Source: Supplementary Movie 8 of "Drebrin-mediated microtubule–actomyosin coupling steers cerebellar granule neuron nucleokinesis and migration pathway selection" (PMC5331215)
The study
The authors study how migrating mouse cerebellar granule neurons coordinate their microtubules and actin, using drebrin, a protein that binds actin filaments and the microtubule plus-end protein EB3. They disturb drebrin and film the neurons in culture and in living cerebellar slices.

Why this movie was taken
It is the control of a pair. Postnatal day 7 mouse cerebellum was electroporated and slices were kept in ex vivo culture. The cells express EB1M, a fragment of EB1 that cannot bind drebrin, from the NeuroD1 promoter (differentiating granule neurons); the companion movie uses EB3M, the drebrin-binding fragment of EB3. Red is H2B-mCherry, marking nuclei of electroporated cells; other cells are unlabelled. Single panel, spinning disk confocal. Printed clock 00:00:00 to 12:13:42 (h:min:s), 49 frames, about 15 min apart if evenly spaced; culture age at the first frame is not given. Scale bar 10 µm. In the related figure the cerebellar surface is at the top; this is probably but not certainly true here.

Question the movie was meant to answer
In which directions, and how far, do the labelled nuclei move relative to the slice surface over about twelve hours?

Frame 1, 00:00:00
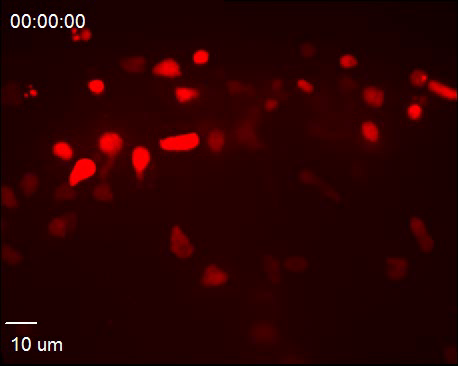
Postnatal granule neurons are being caught as they leave their birthplace. In the developing cerebellum, precursors divide in the external granule layer, then newborn neurons typically extend processes and move parallel to the surface before turning inward along Bergmann glia, past the Purkinje cells, to the internal granule layer. The nucleus follows the leading process in steps, pulled and squeezed by actomyosin and microtubules. Drebrin can link EB3-tipped microtubules to actin, so disrupting that link might alter steering or nuclear advance. EB1M cannot bind drebrin, so this slice should show how cells behave with the link intact.

H2B-mCherry reports only the nuclei of electroporated cells, so leading processes, glia and layer borders are unseen. Many labelled nuclei lie in the band nearer the presumed surface, probably the external granule layer, and fewer, mostly dimmer ones lie deeper, so some cells may already have moved inward. Some nuclei are round; others are deformed: one long nucleus lies parallel to the surface, while teardrop nuclei taper inward, suggesting tangential and radial orientations, though one frame cannot prove movement. Two clusters of small bright fragments near the surface are probably dying cells with broken nuclei, and should be left out of migration counts.

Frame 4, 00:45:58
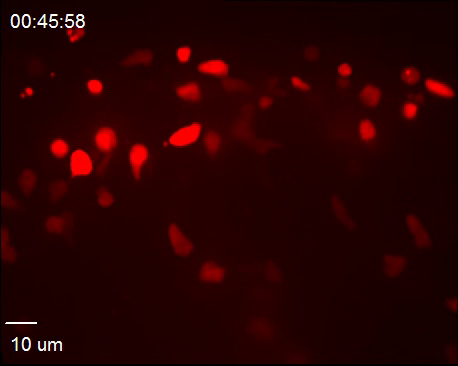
Granule neurons with the drebrin–EB3 link presumably intact are moving their nuclei in steps, some along the surface and some inward, while most stay put. Near the surface, one bright nucleus slides about 15 µm parallel to it. Most of this comes in a single 15-minute jump, after its front briefly forked and before it stretched into a spindle, as if it were squeezed forward. Deeper, a faint nucleus, first drawn into a bulb with a thin front, advances roughly 10 µm obliquely inward, mainly early on, then stays slender and creeps. Actomyosin contraction and microtubule pulling probably drive these bursts, but neither is labelled.

Other nuclei change shape with little travel. The long nucleus tilts and points toward the surface, and one teardrop loses its inward taper and rounds up, while its neighbour keeps its taper without advancing. So the earlier reading of orientation from shape was too strong: a taper alone does not predict movement. Shared shifts of about 1 µm are probably slice drift.

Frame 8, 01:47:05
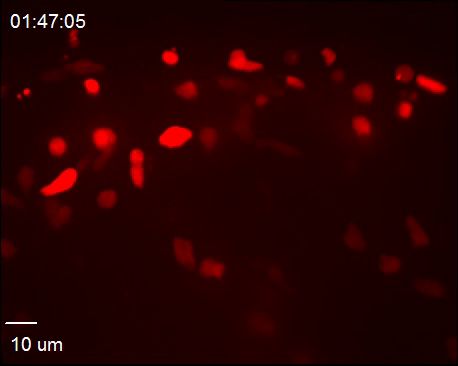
Granule neurons keep moving their nuclei in bursts, with long pauses. Near the surface, a bright nucleus advances about 10 µm along it, mostly in the last half hour. A faint one travels roughly 15 µm the opposite way, rounding up before its largest jump, then stretching along its path, so tangential travel runs in both directions.

Inward, the bright nucleus that had rounded up draws out a taper, shortens, then moves about 5 µm obliquely in the final step. Its teardrop neighbour thickens its front until the chromatin forms two lobes, as if the nucleus were squeezing through a narrow waist, probably under actomyosin pressure behind or pulling ahead. Here the taper did precede nuclear advance, so the earlier pause was not a failure.

Deeper, the slender nucleus did not simply creep: it advances another 8–9 µm inward, mostly by mid-interval, then broadens and stalls. Another enters sideways and slightly toward the surface, so deep movement is not exclusively inward.

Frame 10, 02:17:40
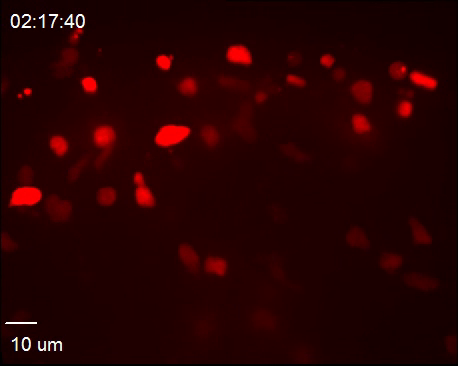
Two neurons bring their nuclei through after a slow build-up. In the two-lobed nucleus, the old waist disappears and a new one forms deeper, with only about a fifth of the H2B signal beyond it; 15 minutes later about two-thirds lies beyond, leaving a small trailing knob, and the nucleus has gained about 8 µm, mostly inward. As the nucleus goes inward, this last waist does not travel with it but ends about 2 µm nearer the surface, suggesting that the nucleus is forced through a roughly fixed constriction, though two frames cannot prove it. That could be a tight gap between neighbours or a contractile zone in the leading process; neither is labelled.

Its brighter neighbour travels about 12 µm, faster in the first step, and changes from a tapered club to a rod to a broad oval, probably as tension relaxes. I grouped it with inward migrants, but its path is now mostly parallel to the surface.

Near the surface, another nucleus withdraws a side arm without advancing along it, so nuclear protrusions do not commit a cell to move. Most other nuclei remain paused.

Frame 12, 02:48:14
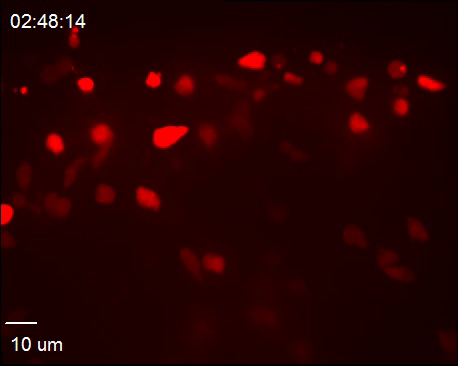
The granule neurons finish one nuclear squeeze and begin other bursts, with inward and tangential movement still running side by side. The two-lobed nucleus draws its trailing knob through within 15 minutes, becomes a single oval, then advances little, so clearing the waist ended the burst; the constriction probably relaxed or lay behind it.

At similar depth, a very bright nucleus pushes out a small inward-facing corner, then moves obliquely inward and partly out of the field in the second step, its rear moving roughly 10 µm. Near the surface, a compact, very bright round nucleus shifts about 6–7 µm, mostly inward and mostly late. Tiny satellite fragments come and go at its edge, so it may be a condensed, dying cell rather than a migrant. Its large neighbour instead travels about 5–6 µm, mainly along the surface, stretching first and then broadening at the front, as if its rear were catching up.

Deep in the slice, a slender nucleus slides about 6 µm, largely parallel to the surface, while another lengthens inward with little advance. The brightest stationary nucleus reshapes without travelling, so deformation alone still does not mark migration.

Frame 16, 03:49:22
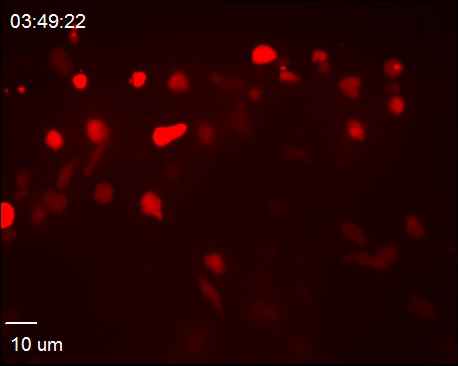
The granule neurons' nuclei still move in bursts and in several directions. The deep slender nucleus that had lengthened inward now travels about 11 µm inward. Its front extends first while its rear lags, then the rear jumps forward in the last step, suggesting strain builds before the back is released or pushed by actomyosin. So that stretch did precede movement.

Deep travel also goes the other way. One faint nucleus climbs about 12 µm obliquely toward the surface, mostly in the last half hour, while another slides about 9 µm, mainly parallel to it. Granule neurons may not all be guided inward, but H2B alone does not identify the cell type: young basket and stellate interneurons are known to migrate toward the surface at this age [PMC5483635].

Near the surface, the large tapered nucleus withdraws its rear, rounds up and gains about 4 µm along the surface, supporting rear catch-up. A bright spindle disappears within 15 minutes, by leaving the field or the focal plane. At mid-depth, one nucleus draws out a thin inward tip but has advanced only about 3 µm, while the brightest narrows at one end without travelling.

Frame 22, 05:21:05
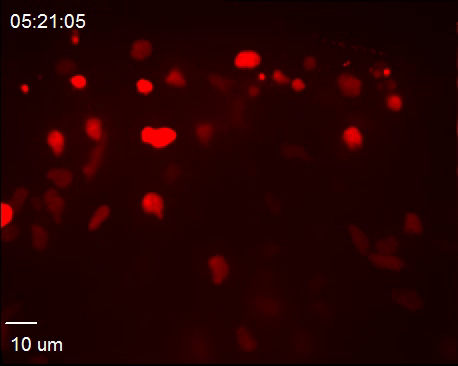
The granule neurons send several nuclei inward, and not all of them in bursts. The deep slender nucleus glides about 18 µm obliquely inward over 90 minutes, advancing in every frame and then slowing as it shortens, so my "bursts" account does not fit every cell. It probably keeps near-continuous traction. By contrast, a round mid-depth nucleus waits an hour, then stretches and moves about 7 µm inward in 30 minutes, with no taper until it moves. Another nearby gains about 7 µm inward, mostly early.

Just under the surface, a spindle-shaped nucleus comes into view beside a dimmer one, travels about 16 µm mainly along the surface in 45 minutes, and rounds up. The large bright surface nucleus reverses, creeping about 5 µm back along the path it came by, so tangential travel is not one-way even in one cell.

The brightest nucleus withdraws its narrow end and bulges at the opposite one, shifting only about 3 µm; forces on it may be switching sides. The mid-depth nucleus with the thin inward tip still has not advanced.

A round surface nucleus holding a bright spot abruptly loses about half its H2B signal within 15 minutes, then leaves the spot and a few dim pieces, probably a dying cell that should not count as migration.

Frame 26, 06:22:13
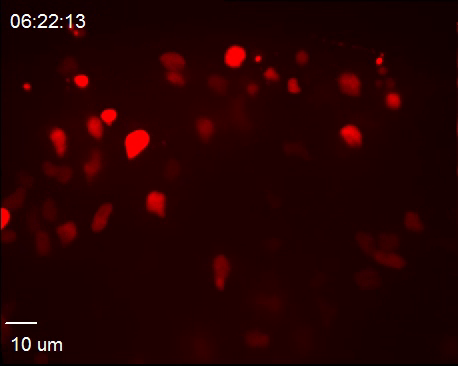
One granule neuron appears to turn from its long pause toward inward movement, as expected when neurons switch to radial migration. The brightest nucleus closes up its rear, merges its two lobes, and travels about 7 µm, mainly sideways, while extending an inward point. Its chromatin is probably being pulled into a newly oriented leading process.

A small, compact bright nucleus near the surface moves more erratically: it slides about 11 µm along the surface, nearly pauses, then jumps about 9 µm inward in one step. It could be turning too, but its rounded, condensed form and the satellite fragments that keep changing position on its edge fit a dying cell better, perhaps carried by a phagocyte.

The large surface nucleus creeps back another 4 µm along the surface, while a faint one nearby accelerates about 10 µm the other way. Deeper, one nucleus gains roughly 10 µm inward, while another glides about 14 µm obliquely toward the surface, so directions remain mixed. The mid-depth nucleus with the thin tip thickens it without advancing, and a deeper one narrows at its inward front, also without much travel.

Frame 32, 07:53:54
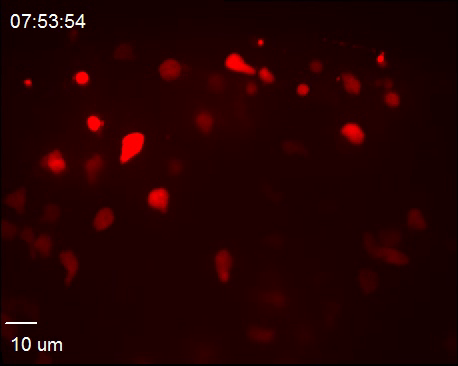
The granule neurons keep inward and tangential movement running together, while one surface cell starts forward and is drawn back. The round bright surface nucleus pushes out a corner and stretches along the surface. Its bulk then slips back, leaving a thin front and only 2–3 µm of net advance, as if the pull outlasted the release of its rear.

The compact bright nucleus with the satellite passes over a dimmer neighbour, then jumps back about 5 µm toward the surface. Such reversals suit a dying cell, perhaps handled by a phagocyte, better than radial migration.

Inward, a deep nucleus waits 30 minutes, narrows, advances about 10 µm in the next hour, and extends a new thin front. A shallower one gains about 7 µm, mostly late. A faint surface nucleus, probably one cell throughout, slides roughly 18 µm along the surface, mainly early.

The brightest nucleus gains only about 2 µm despite its inward point, so its turn is still incomplete.

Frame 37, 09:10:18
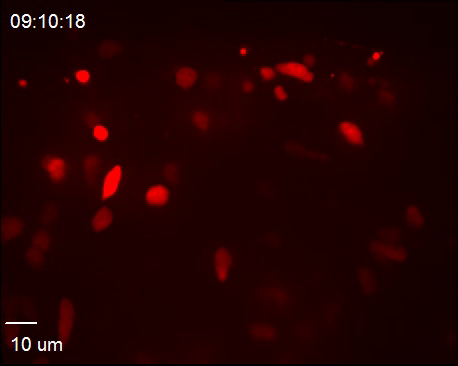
The brightest neuron at last completes a long two-part advance inward, confirming that its inward point marked its migration path. For about an hour the front of its nucleus extends roughly 7 µm while the rear gains only 2–3 µm; then the rear jumps about 9 µm in one 15-minute step and the nucleus shortens into a spindle. The leading side probably pulls chromatin forward until actomyosin contraction or loss of adhesion frees the back. In cultured granule neurons the centrosome moves before the nucleus [PMC4289176]; the centrosome is not labelled here, so its part is unknown.

A deep nucleus instead straightens into a rod and glides about 17 µm inward, advancing in every frame and accelerating. Just under the surface, the nucleus that had slipped back stretches, probably passes its dimmer neighbour, and ends about 18 µm along, mostly within 45 minutes, so that slip was not an abandoned move. A small nucleus nearby travels about 7 µm the opposite way.

A mid-depth nucleus withdraws its inward corner and rounds up without advancing. Two surface nuclei dim together late, probably leaving focus.

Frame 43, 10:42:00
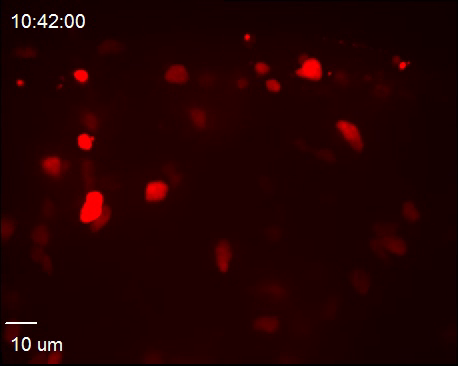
The brightest neuron makes another inward stroke, then stalls for an hour. Its nucleus lengthens as the front gains about 9 µm and the rear 5 µm; in the next 15 minutes the rear catches up. It then broadens and develops a shallow waist over a dimmer nucleus that barely moves. Traction may have relaxed, or a tight gap may be holding it; neither is labelled.

The deep gliding nucleus reaches the field edge, its rear advancing about 10 µm in 30 minutes, nearly pausing, then moving again. So its glide was not lasting. Near the surface, the elongated bright nucleus pulls its rear forward about 5 µm and rounds up, mostly late.

A compact bright nucleus, probably the earlier suspect, shifts back and forth by up to 8 µm and carries a small fragment, more like a dying or phagocytosed cell than directed migration. Two surface nuclei brighten and dim together again, supporting a focus change. Many others stay put; a shared 1–2 µm surfaceward shift is probably slice drift.

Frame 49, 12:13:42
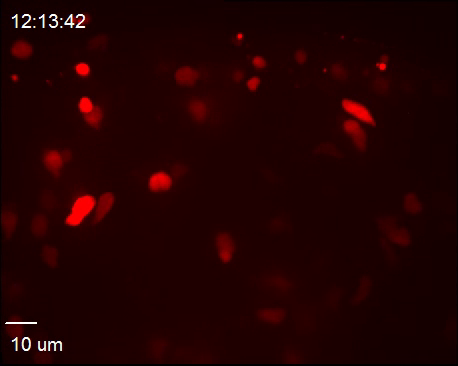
The granule neurons end the movie with the clearest switch from travel along the surface to inward movement. The bright surface nucleus, rounded after its tangential run, waits about 45 minutes, then stretches and moves roughly 20 µm obliquely inward in the last 45, fastest in the middle step, leaving a dim neighbour behind. Its chromatin is probably pulled into a new inward-pointing leading process, which is unlabelled.

The brightest nucleus loses its waist, tilts, and late on forms a narrowed front; allowing for a shared surfaceward drift of 2–3 µm, it gains about 5–6 µm obliquely inward, so its stall was temporary. A deep nucleus bends into a crescent with little travel. The compact suspect leaps about 10 µm back toward the surface, again more like a carried, dying cell than a migrant.

Over twelve hours, control neurons thus mix pauses, bursts and glides, tangentially and inward, while a few nuclei of uncertain cell type move surfaceward. Whether this depends on drebrin–EB3 binding requires the EB3M movie.

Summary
Newborn granule neurons move their nuclei behind unlabelled leading processes, probably using microtubule traction and actomyosin contraction, first along the cerebellar surface and then inward. With EB1M, which should leave drebrin–EB3 binding intact, most nuclei paused for long periods, then advanced about 5–12 µm in bursts of 15–45 minutes. Some glided continuously instead: about 18 µm inward before 05:21, and another 17 µm before 09:10. Around 02:17–02:48 one nucleus squeezed through a narrow waist and then largely stalled. The brightest nucleus reshaped near one place until about 05:21, then turned and advanced inward, its front first and its rear catching up (by 09:10 and again by 10:42). A bright surface nucleus, probably one cell throughout, travelled along the surface, crept back about 8–9 µm between 03:49 and 06:22, ran on after 07:53, and turned obliquely inward in the last 45 minutes. Two faint deep nuclei moved obliquely surfaceward, one about 30 µm; their cell type is uncertain. Some surface cells broke up, probably dying.

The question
Partly answered. Nuclei move along the surface in both directions and obliquely inward; fewer move surfaceward, and many barely travel. Comparing 00:00 with 12:13, the brightest nucleus ends roughly 25–30 µm inward and a similar distance sideways, after allowing for drift. The surface nucleus, if one cell, ends about 60 µm along and 15–20 µm inward; 07:53 and 12:13 show its tangential phase and turn. Slice drift of several micrometres toward the surface understates inward travel. Layer borders are unmarked, cells leave the field or focus, and identities are sometimes uncertain, so no population average follows. In the EB3M companion movie at least one nucleus still moves about 20 µm inward, so the effect of drebrin needs counts from several slices, not one pair of movies.

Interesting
First, in the nucleus that squeezed, the last waist did not move inward with the chromatin but shifted about 2 µm the other way (02:02–02:17). This suggests a roughly fixed tissue gap or a contractile ring. I am fairly sure of the squeeze, not its cause. Label membranes, myosin II and neighbouring cells, then inhibit myosin.

Second, some nuclei extend in front and release the rear later, while others glide, and a persistent inward tip (03:49–07:53) can precede no advance. Traction and rear release may be separately controlled. I am moderately sure; 15-minute sampling could make small steps look like gliding. Image every minute or two with centrosome, actin and adhesion reporters.

Third, a round surface nucleus held a bright spot that changed position within it for over four hours, then lost about half its H2B signal in 15 minutes (by 04:35), leaving the spot and dim pieces. Elsewhere a compact nucleus with changing satellites moved back and forth. The spot may be condensed chromatin in a dying cell, or debris inside a phagocyte. Death is likely; engulfment is a guess. Add a caspase reporter and label microglia.

